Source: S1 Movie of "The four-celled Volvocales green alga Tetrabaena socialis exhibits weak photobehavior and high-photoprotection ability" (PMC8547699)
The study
The authors test how Tetrabaena socialis, a volvocine alga with four cells arranged in a square, responds to light, and compare its swimming behaviour and photosynthesis with those of the unicellular relative Chlamydomonas reinhardtii. Each Tetrabaena cell has two cilia and one eyespot.

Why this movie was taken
It is part of the phototaxis tests, in which swimming is watched under a microscope before and during light from one side. It shows live colonies of strain NIES-571; no drug treatment is mentioned and there is no fluorescent marker. Single panel. The methods describe observation under dim red light (λ > 630 nm), which probably explains the pink-red field; they say dark-field, but the frames look bright-field. Green light (525 nm; about 30 µmol photons m⁻² s⁻¹ in the methods) comes from the left from about 5 s, when a white arrow appears. The printed clock runs from 0 to 15 s (451 frames, about 30 per second). No scale bar is given.

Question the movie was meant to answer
Does the swimming direction of the colonies change, or not, when green light is switched on from one side?

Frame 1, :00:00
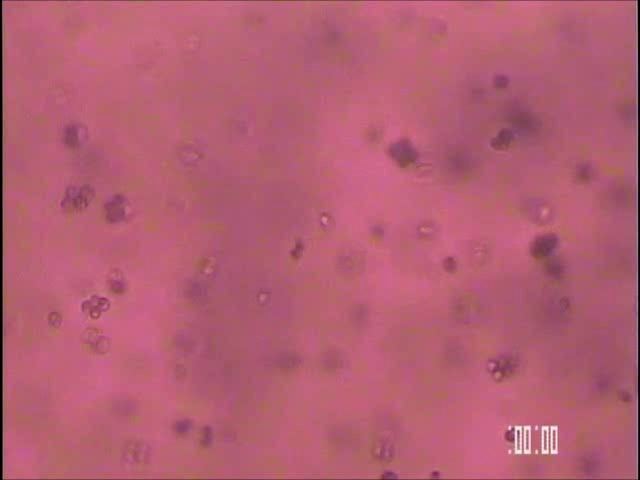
Each *Tetrabaena socialis* colony is four cells joined in a square, and with two cilia per cell, eight cilia must together propel and steer a body with no central controller. Each cell also carries an eyespot, with two or three pigment layers as in *Chlamydomonas*, and the four are set symmetrically around the colony (PMC3859500). In *Chlamydomonas*, the eyespot shades or reflects light onto channelrhodopsins in the overlying membrane. As the cell rotates while swimming, light from one side gives a periodic signal, and the resulting ion currents and calcium entry change the balance between its two cilia and turn it. A colony need not have its cells signal to each other: in the related colony *Gonium*, cells on the lit side weaken their beat, each responding alone, and the imbalance turns the whole plate (PMC7616084). The experiment asks whether *Tetrabaena* does something similar: dim red light should barely excite such photoreceptors, whereas the 525 nm light to come is well suited to them in *Chlamydomonas*.

For now the colonies have no side light, so this is the baseline. They are scattered through the depth of the fluid without gathering on one side, and some show four distinct cells face-on while others are tilted or out of focus. The smaller single or paired bodies may be separated cells, partial colonies or colonies seen edge-on. Cilia and eyespots are not resolved, and one still frame cannot show which colonies are swimming, or where.

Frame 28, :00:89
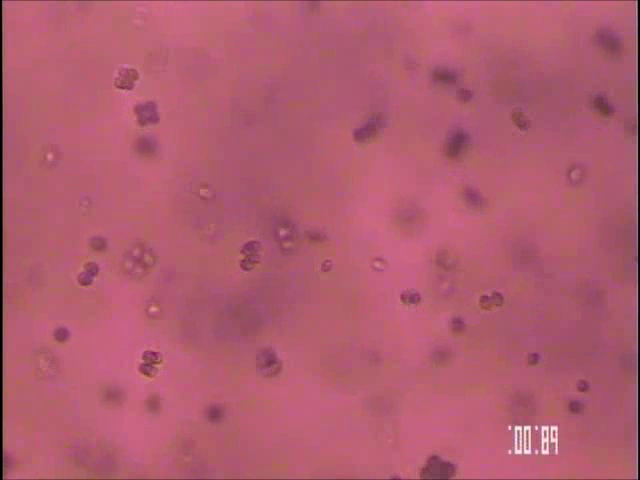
With no side light yet, the colonies swim actively on mixed headings: several cross a few of their own widths in under a second, some travelling in opposite directions, and a few curve. The mix is not even, however. More than half of the moving bodies have a strong rightward component and about a fifth a leftward one, while bodies that barely move show no common drift, so the lean seems to belong to the swimmers rather than to flowing fluid. This uneven swimming is the baseline against which any response to light must be judged.

The tracks also show how the four cells work together. Several colonies that looked square turn edge-on as they travel, and their short bar or cell pair then lies across the direction of travel. The flat face therefore seems to lead, as reported for this species, which swims with its ciliary bases forward while the colony rotates (PMC3859500). Their changing outlines fit rolling or wobbling, which could let each eyespot scan its surroundings, but full rotations cannot be followed here.

At least some of the paired bodies noted earlier are thus whole colonies seen edge-on. Many small single bodies move much less, mostly a slow drift, so they may be weakly swimming or nonmotile cells carried by the fluid.

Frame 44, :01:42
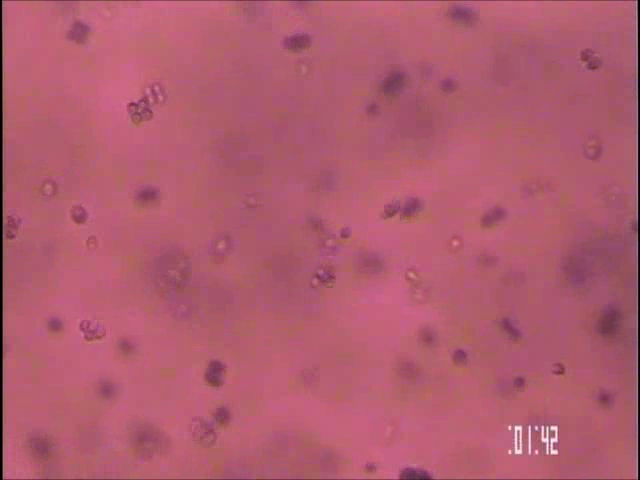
Without a side light, the colonies still swim on separate headings. Two edge-on colonies near the centre swim in opposite directions, each covering about three colony widths in half a second, and end up side by side without gathering or clumping. Both keep their flat bar broadly across the path, supporting the idea that the face leads.

Rotation is now easier to see. One face-on colony stays almost in place but comes into focus while its four cells turn together by at least an eighth of a turn, so it is probably spinning as it swims along the line of sight. A slower edge-on colony instead swings its bar through roughly 70° as its path bends, so it can reorient without a side cue, probably through unequal thrust among its cilia, though wobble could contribute.

One correction: some neighbouring small bodies move in opposite directions, so shared fluid drift cannot explain all of them, and some probably swim.

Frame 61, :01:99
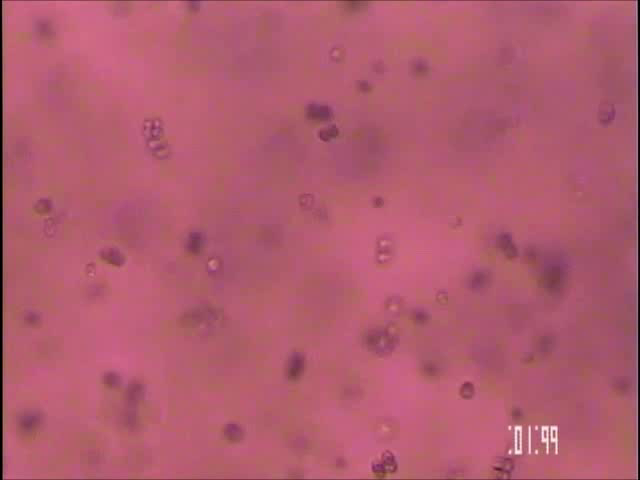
The colonies still swim independently in the absence of side light. The two edge-on colonies that met near the centre have passed and separated in opposite directions, each covering several of its own widths. Their encounter was therefore just crossing paths, with no sign of sticking or shared steering. The one travelling up-field now lies close to another coming down-field.

Movement with the face leading gains support. One colony that showed its separate cells turns edge-on as it moves up-field, and its two-cell bar lies across its path. Another keeps its bar across a nearly straight sideways run, which suggests that cilia on all four cells are giving fairly balanced thrust.

By contrast, an edge-on colony right of centre swings its bar through about 90° while advancing only about one colony length. Uneven ciliary thrust could do this, though roll or wobble remains possible. Such turns happen without a directional cue, so a single turn after the green light comes on would not prove phototaxis; a shared change of heading would be needed.

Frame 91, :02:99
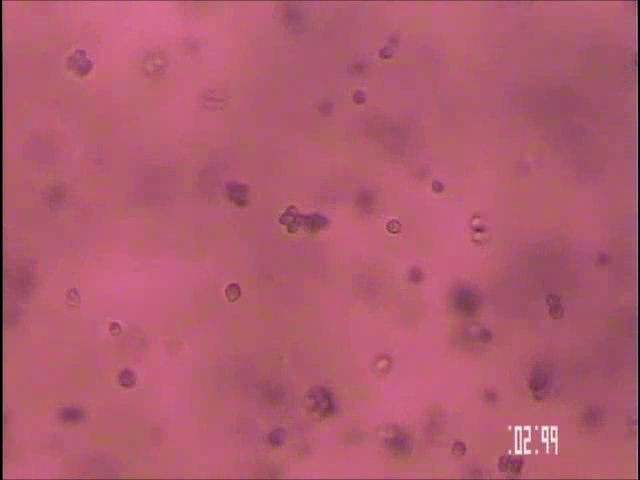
Still without side light, the colonies keep swimming on independent headings: some cross to the right, others move up-field or toward the left, and one runs down-field. The close encounters again end in separation. The near-touching pair in the upper centre pass in opposite directions, and the upper-left pair curve around each other before parting, so chance crossing still explains them.

One colony left of centre gives stronger support for face-first swimming. It travels right as an edge-on two-cell bar, then opens to show four cells, and its sideways progress falls to roughly half. This is expected if the eight cilia drive the colony along the axis through its face: as the face tilts toward or away from the viewer, more of the swimming lies along the line of sight. Genuine slowing is also possible.

Two neighbouring single bodies below centre creep in opposite directions, while another travels right almost as fast as a colony, so at least that one is probably swimming.

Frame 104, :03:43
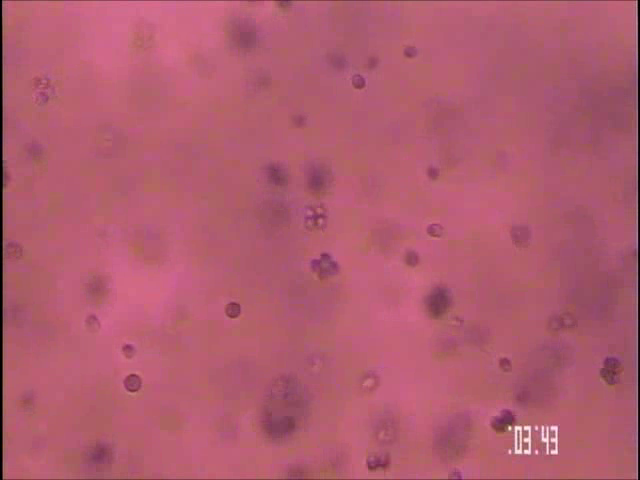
With no side light yet, the colonies still hold independent headings, but the pair touching near the centre shows how one body plan gives different apparent motions. The colonies part without sticking. One stays face-on, shifting only about one width while its four cells turn together and its focus changes, as expected if it spins while swimming mainly toward or away from the viewer. Its neighbour heads down-field with its edge-on bar across its path, then opens to show four cells. It slows only slightly, so tilting and swimming direction are not rigidly coupled over such a short time.

Near the right edge, another colony keeps its bar upright while travelling right for about two to three widths, again fitting face-first swimming. Nearby, a slow two-cell body swings its bar from nearly upright to level in about 0.2 s with little progress, so rolling is as plausible as steering.

Just above centre, two blurred colonies approach from opposite sides, so headings remain mixed. Even so, rightward runs outnumber leftward ones by nearly three to one in this short stretch, so the baseline is not free of directional lean.

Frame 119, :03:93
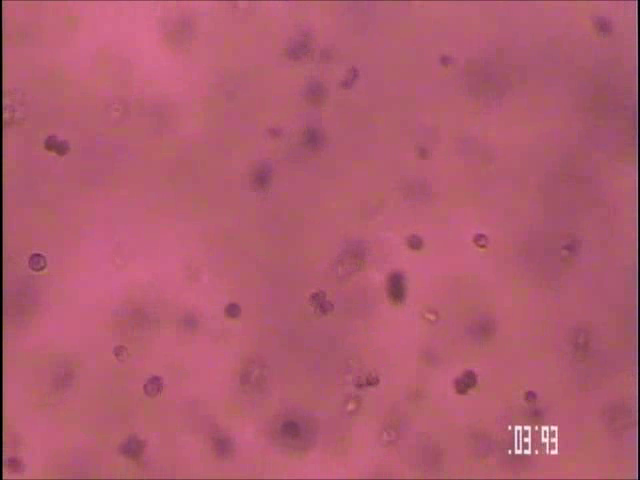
Still without side light, the colonies keep steering independently. One enters at the left edge, first travelling rightward with its two-cell bar steep, then curving up-field as the bar swings toward level while staying roughly across the path. Because body and heading turn together, unequal ciliary thrust explains this better than rolling alone.

The two face-on colonies near the centre also diverge. The lower one turns its four cells from a diamond to a square in about 0.2 s, then partway on, consistent with spinning about the axis through its face. Its sideways progress now falls clearly, so the earlier weak slowing looks like the start of a delayed change. The upper one loses focus, tilts and gains sideways speed. Both support face-first swimming, although real speed changes remain possible.

Right of centre, two edge-on colonies head left and up-left, while the left-edge colony goes right. The blurred pair cross and part, so there is still no shared heading.

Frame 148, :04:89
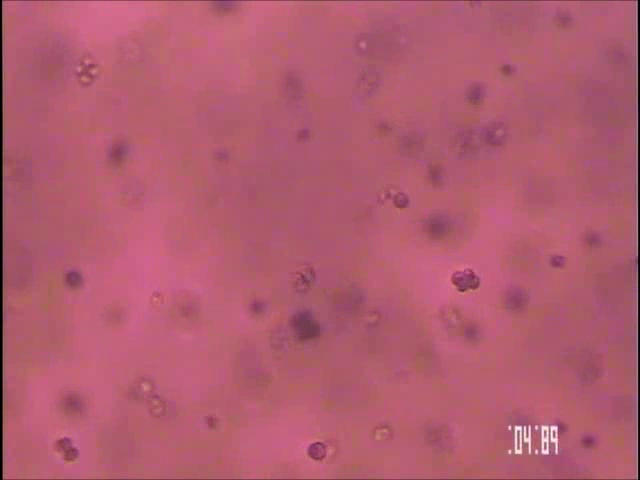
With no arrow yet, this is the end of the baseline, and the colonies still show no single shared heading, although over the whole five seconds their paths lean modestly rightward. Its cause is not visible, and it must not later be mistaken for a light response.

Right of centre, a colony swims up-field at fairly steady speed for about four widths, its path bending slightly leftward and then rightward. Its outline alternates between a two-cell bar and an open four-cell view. Pure spin about a face-first axis would keep it edge-on, so the face axis is probably tilted from the path and wobbles as the colony rotates. That might sweep the eyespots through different directions, although a full helix cannot be resolved.

The left-edge colony continues up-field, then opens face-on, shifts focus and slows sharply, as expected if it is now swimming largely in depth. A slowdown in thrust could add to this. Face-on colonies like this one take roughly 0.2 to 0.4 s per eighth of a turn, or about half a turn per second. That is near *Gonium* (about 0.4 turns per second, PMC7616084) and well below *Chlamydomonas* (about 1.7, PMC7616094).

Near the centre, a colony moving up-left and a darker, out-of-focus colony moving down-left overlap and then part, probably at different depths. One single cell travels steadily rightward while a neighbour creeps up-field, supporting independent swimming.

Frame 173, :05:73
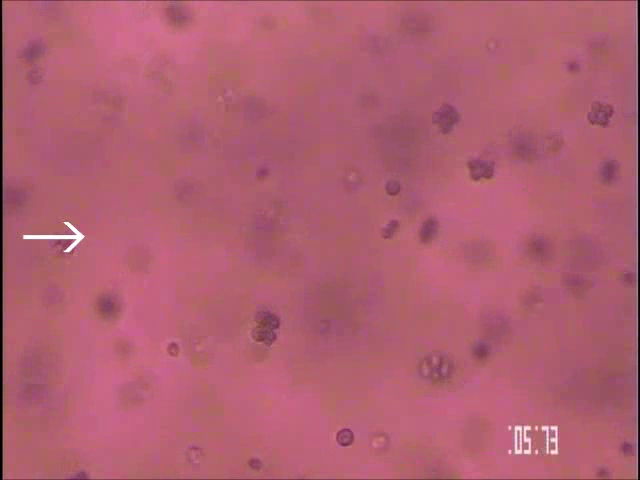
The green light has now been on for roughly 0.7 s, the arrow having appeared by :05:03, and the colonies show neither a shared turn nor an obvious stop or reversal. One colony at upper right keeps a nearly straight rightward, down-field run through light onset, while another at upper left, previously almost stationary and face-on, runs rightward for several widths, also away from the source. Yet other colonies head left or up-left, and one below right moves mostly up-field.

The colony right of centre bends from up-field to up-left while tilting from face-on to edge-on. Similar turns occurred in the dark-red baseline, so this could be ordinary reorientation from uneven ciliary thrust. The face-on colony near the centre spins as it edges leftward, so light could still sweep across its eyespots.

Either the eyespot signal is not steering the eight cilia together, or coordinated turning needs longer; *Chlamydomonas* itself may take several body rotations to realign.

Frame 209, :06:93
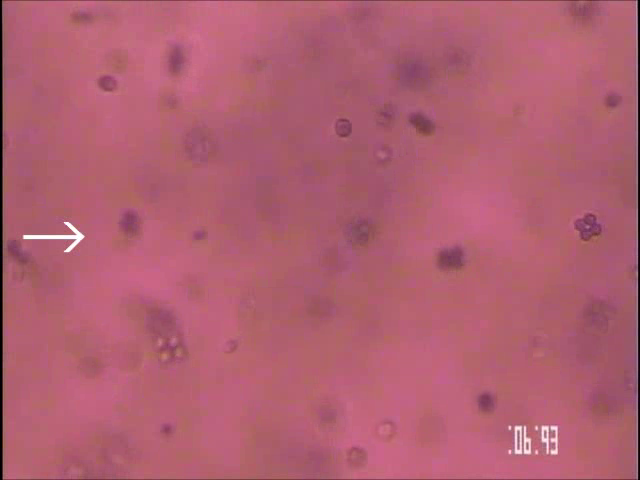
Nearly 2 s into the green light, the colonies still share no heading. At the roughly half turn per second seen in face-on colonies, each eyespot has swept the beam only about once, although the four together have met it about four times. *Gonium*, which spins at a similar rate, needs about 5 s for a full reversal even in bright light (PMC7616084), so a slow response is still possible.

Colonies travel both ways along the light axis: one from the left edge heads away from the source and another crosses the upper centre rightward and down-field, while the large face-on colony below centre moves left, toward it. Several others swim up-field, across it.

Steering itself works. The edge-on colony right of centre heads up-left, then bends up-right by roughly 70–90° at about :06:33, its bar swinging to stay across the path. Uneven ciliary thrust probably turns it, but similar turns occurred before the light and its neighbours do not copy it.

One four-celled colony at lower right climbs about four widths without becoming a clear bar, while its focus changes. It probably swims obliquely in depth, so an open face does not by itself mean little sideways progress.

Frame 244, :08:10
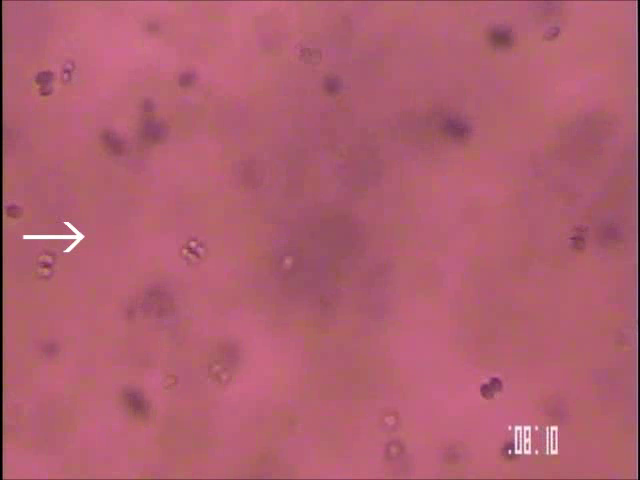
Three seconds into the green light, the colonies still do not align with it. Runs with a component away from the source are clearly more common now, but they fan out: two edge-on colonies cross the centre right and down-field, while others go up-right. One just right of centre climbs almost straight up-field for about five widths, across the light. Rightward excesses nearly as strong occurred in the dark-red baseline, so this one is poor evidence for negative phototaxis. Newcomers at the left edge, which must travel rightward to be seen, add to it.

One upper-left colony does turn, from leftward to down-field within about half a second, but it does not settle onto the light axis. Baseline colonies made similar turns, so unequal ciliary thrust without light guidance suffices. A single cell crosses it, continuing rightward.

Left of centre, a four-celled colony goes from dark and blurred, through sharp focus, to bright-centred while its cells rotate together and its sideways progress slows. It is probably spinning along the line of sight, so its cilia keep working and its eyespots should still sweep through the green light.

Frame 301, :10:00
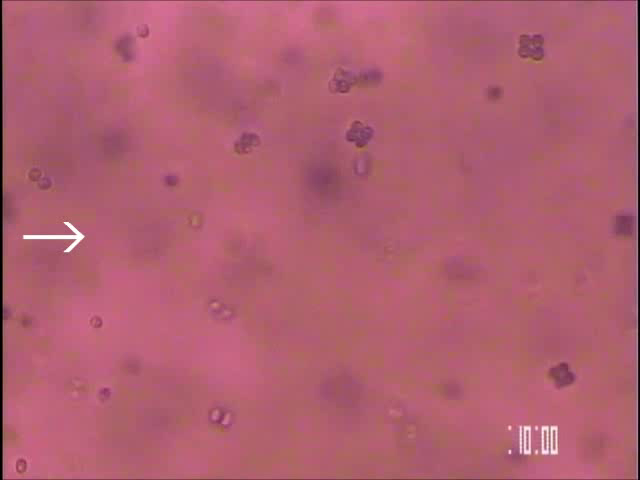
Five seconds into the green light, the eight cilia still drive and turn each colony, but their steering is not tied to the light axis. At about half a turn per second the colonies have made only two or three turns, yet *Gonium*, spinning at a similar rate, completes a full reversal in about this time under bright light (PMC7616084). A slow response is therefore becoming less likely, though not excluded.

One colony runs steadily down-field from the upper centre for several widths, across the light and drifting toward the source, alternating between an open view and a bar. It overlaps a blurred colony climbing up-right, probably at another depth, and both keep their courses. At the right edge, a colony heads down-field, swings toward the source, then turns down-field again while alternating between a bar and an open square.

The clearest candidate for avoidance is the slow edge-on colony near the left edge, which moves toward the source, then curves up-field and away. The opposing turn at the right edge makes unguided, uneven ciliary thrust more likely. The strong away-from-light excess of the previous interval has also faded.

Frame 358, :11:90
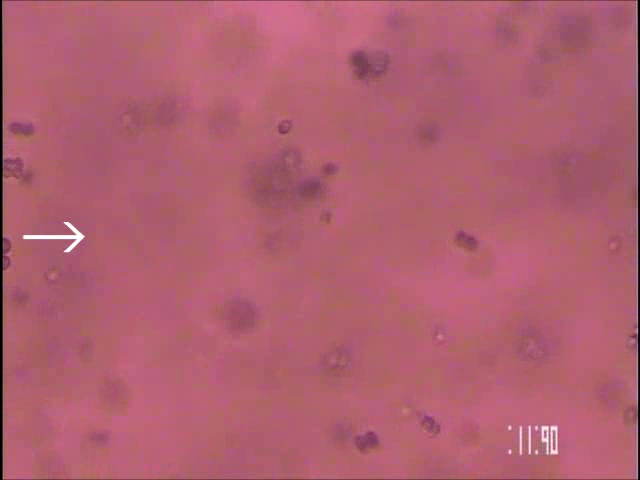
Almost seven seconds into the green light, the colonies still propel themselves vigorously without taking a heading from it. The open colony left of centre turns edge-on and runs down-field for about thirteen widths in under two seconds, its bar mostly across its path. Another climbs past it in the opposite direction. Both drift away from the source as they cross the beam, but neither aligns with it.

Other colonies swim toward the light. One enters at the top and moves steadily down-left for about four widths with its bar steep, so the eight cilia can sustain balanced, face-first thrust partly toward the source. Another at lower right first swims toward it, then bends down-field, probably through uneven thrust. The avoidance candidate near the left edge also moves back toward the source, weakening that reading.

One single cell holds a nearly straight course away from the light while another creeps toward it, so the swimming single cells show no common response either.

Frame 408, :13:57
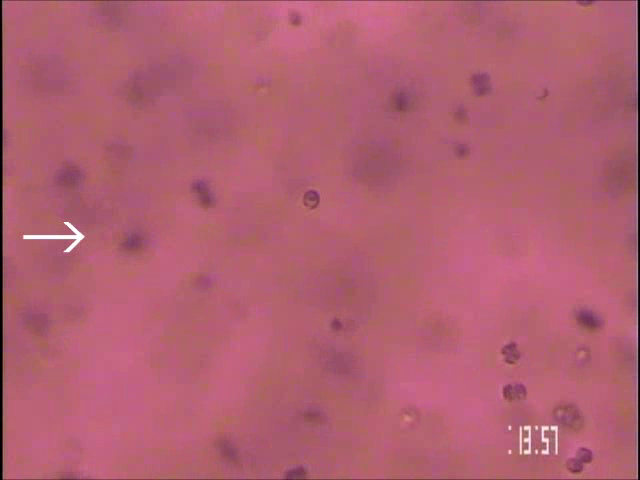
More than eight seconds into the green light, the colonies still do not turn as a group. The colony that entered at the top keeps swimming down-left, partly toward the source, for about nine widths, its path bending to a shallower angle without ever lining up with the beam. Another colony crosses its path and runs almost straight away from the light for about seven widths. At upper right, a third covers five or six widths almost straight toward the source with its four cells partly open. At lower right, a colony swims away and then bends up-field, crossing close to a descending two-cell body without sticking. Sustained runs both ways argue against consistent attraction or avoidance.

Near the left edge, a face-on colony moves toward the source, comes through focus as its four cells turn together at about half a turn per second, then slides down-field. It is probably spinning while swimming partly in depth, so its eyespots should still scan the beam without the cilia holding that heading.

One correction: the descending pair narrows briefly almost to a single-cell outline, which an edge-on square should not do, so some pairs may be partial colonies.

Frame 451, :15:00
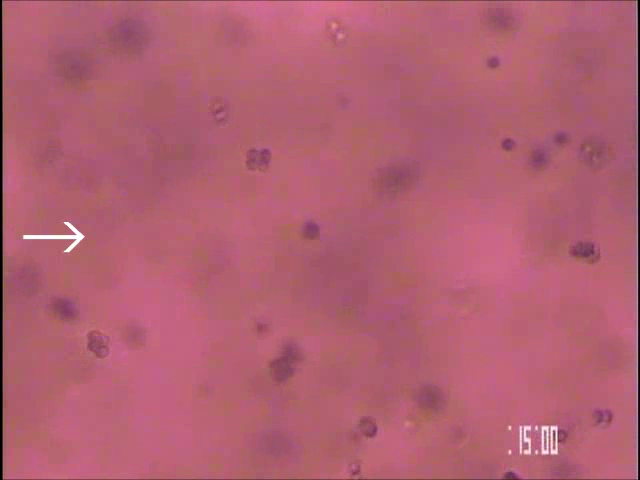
Ten seconds into the green light, about five body turns for a colony spinning at half a turn per second, the colonies still swim and steer without taking a heading from it. At left, two edge-on colonies run down-field for several widths, one bending toward the source while the other moves away. In the upper right, another two cross and keep their courses, one away and the other toward the source. At lower right, an open colony passes a descending one and climbs about six widths across the light, turning edge-on, so balanced thrust needs no alignment with the beam. Near the upper left, a four-celled colony turns its cells together as it moves down-field, so the eyespots should still be scanning.

This movie therefore shows no detectable phototaxis at this light level. Moving bodies lean modestly rightward, away from the source, but by the same amount before and after the light came on, so the light did not cause the lean. Since propulsion and turning work, the weak link is probably between light and steering: poor eyespot sensing, weak signalling, or cilia that do not change their beat appropriately. The movie cannot separate these, but a missing eyespot is unlikely, since this species' eyespot is built much like that of *Chlamydomonas* (PMC3859500).

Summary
*Tetrabaena* colonies swim as flat four-celled squares driven by eight cilia, which are not resolved here. Before the green light (:00:00 to about :05), they moved on mixed headings with a modest rightward lean. Many travelled edge-on with their two-cell bar across the path, so the face leads, as reported for this species (PMC3859500). Others stayed nearly in place while their four cells turned together at about half a turn per second, as expected for spinning along the line of sight. Turns of roughly 70–90° also occurred without a side cue, probably through uneven ciliary thrust. Colonies that met passed without sticking.

After the arrow appeared (:05:03), swimming continued with no stop, reversal or shared turn, and bodies tracked through the onset kept their mean speed. *Gonium*, by contrast, halves its speed for a few seconds after a change of light direction (PMC7616084). From :05:73 to :15:00, colonies ran toward, away from and across the light, sometimes for many widths. Propulsion and turning therefore work, and the missing step probably lies between light detection and steering: photoreceptor sensing, signalling, or the ciliary response. The movie cannot say which.

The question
The colonies do not detectably redirect their swimming when green light comes from one side. Tracked paths lean away from the source by the same amount before and after the light (mean component about 0.15 of full alignment), so the lean is not a light response. The larger excess at :08:10 had near equals in the baseline and did not last. In the companion *Chlamydomonas* movie, green light of the same wavelength and timing turns cells toward the source: the same measure shifts within about 2 s and reaches about 0.7 of full alignment. The test can therefore reveal strong phototaxis. Ten seconds is about five colony rotations, and *Gonium*, at a similar spin, reverses in about 5 s in bright light (PMC7616084), so strong, rapid phototaxis is ruled out. A weak or slower bias is not. Fewer bodies are in view by :15:00, perhaps through movement in depth, so headings need three-dimensional tracking, and only one light level was tested.

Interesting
1. Single cells, some apparently swimming, also show no common response: at :11:90 one goes away from the light and another creeps toward it. If they are separated *Tetrabaena* cells, the deficit lies within each cell rather than in how four cells act together. Confidence is low, as their identity is unknown and they are few. Test: isolate single cells and track them beside *Chlamydomonas*.

2. Colonies swim face-first with a wobble, best seen before :04:89, when one alternates between bar and open square. A companion high-speed movie shows the cilia ahead of an edge-on colony. The wobble might sweep the eyespots through different directions; in *Gonium*, wavier swimmers reorient faster (PMC7616084). Confidence is high for face-first swimming, low for the sensory role here. Test: high-speed three-dimensional imaging of cilia and eyespots.

3. No stop or reversal follows light onset (:05:73). In companion movies, a *Tetrabaena* colony swims on at nearly the same speed after a bright flash, whereas a *Chlamydomonas* cell backs up, so dim light alone is a poor explanation. Another colony halts spontaneously for more than a second, which its authors link to a switch of ciliary waveform. The cilia can therefore change their beat, and light may simply fail to trigger the change. Confidence is moderate, as each companion movie shows one colony. Test: graded flashes with high-speed ciliary imaging and photocurrent recording.

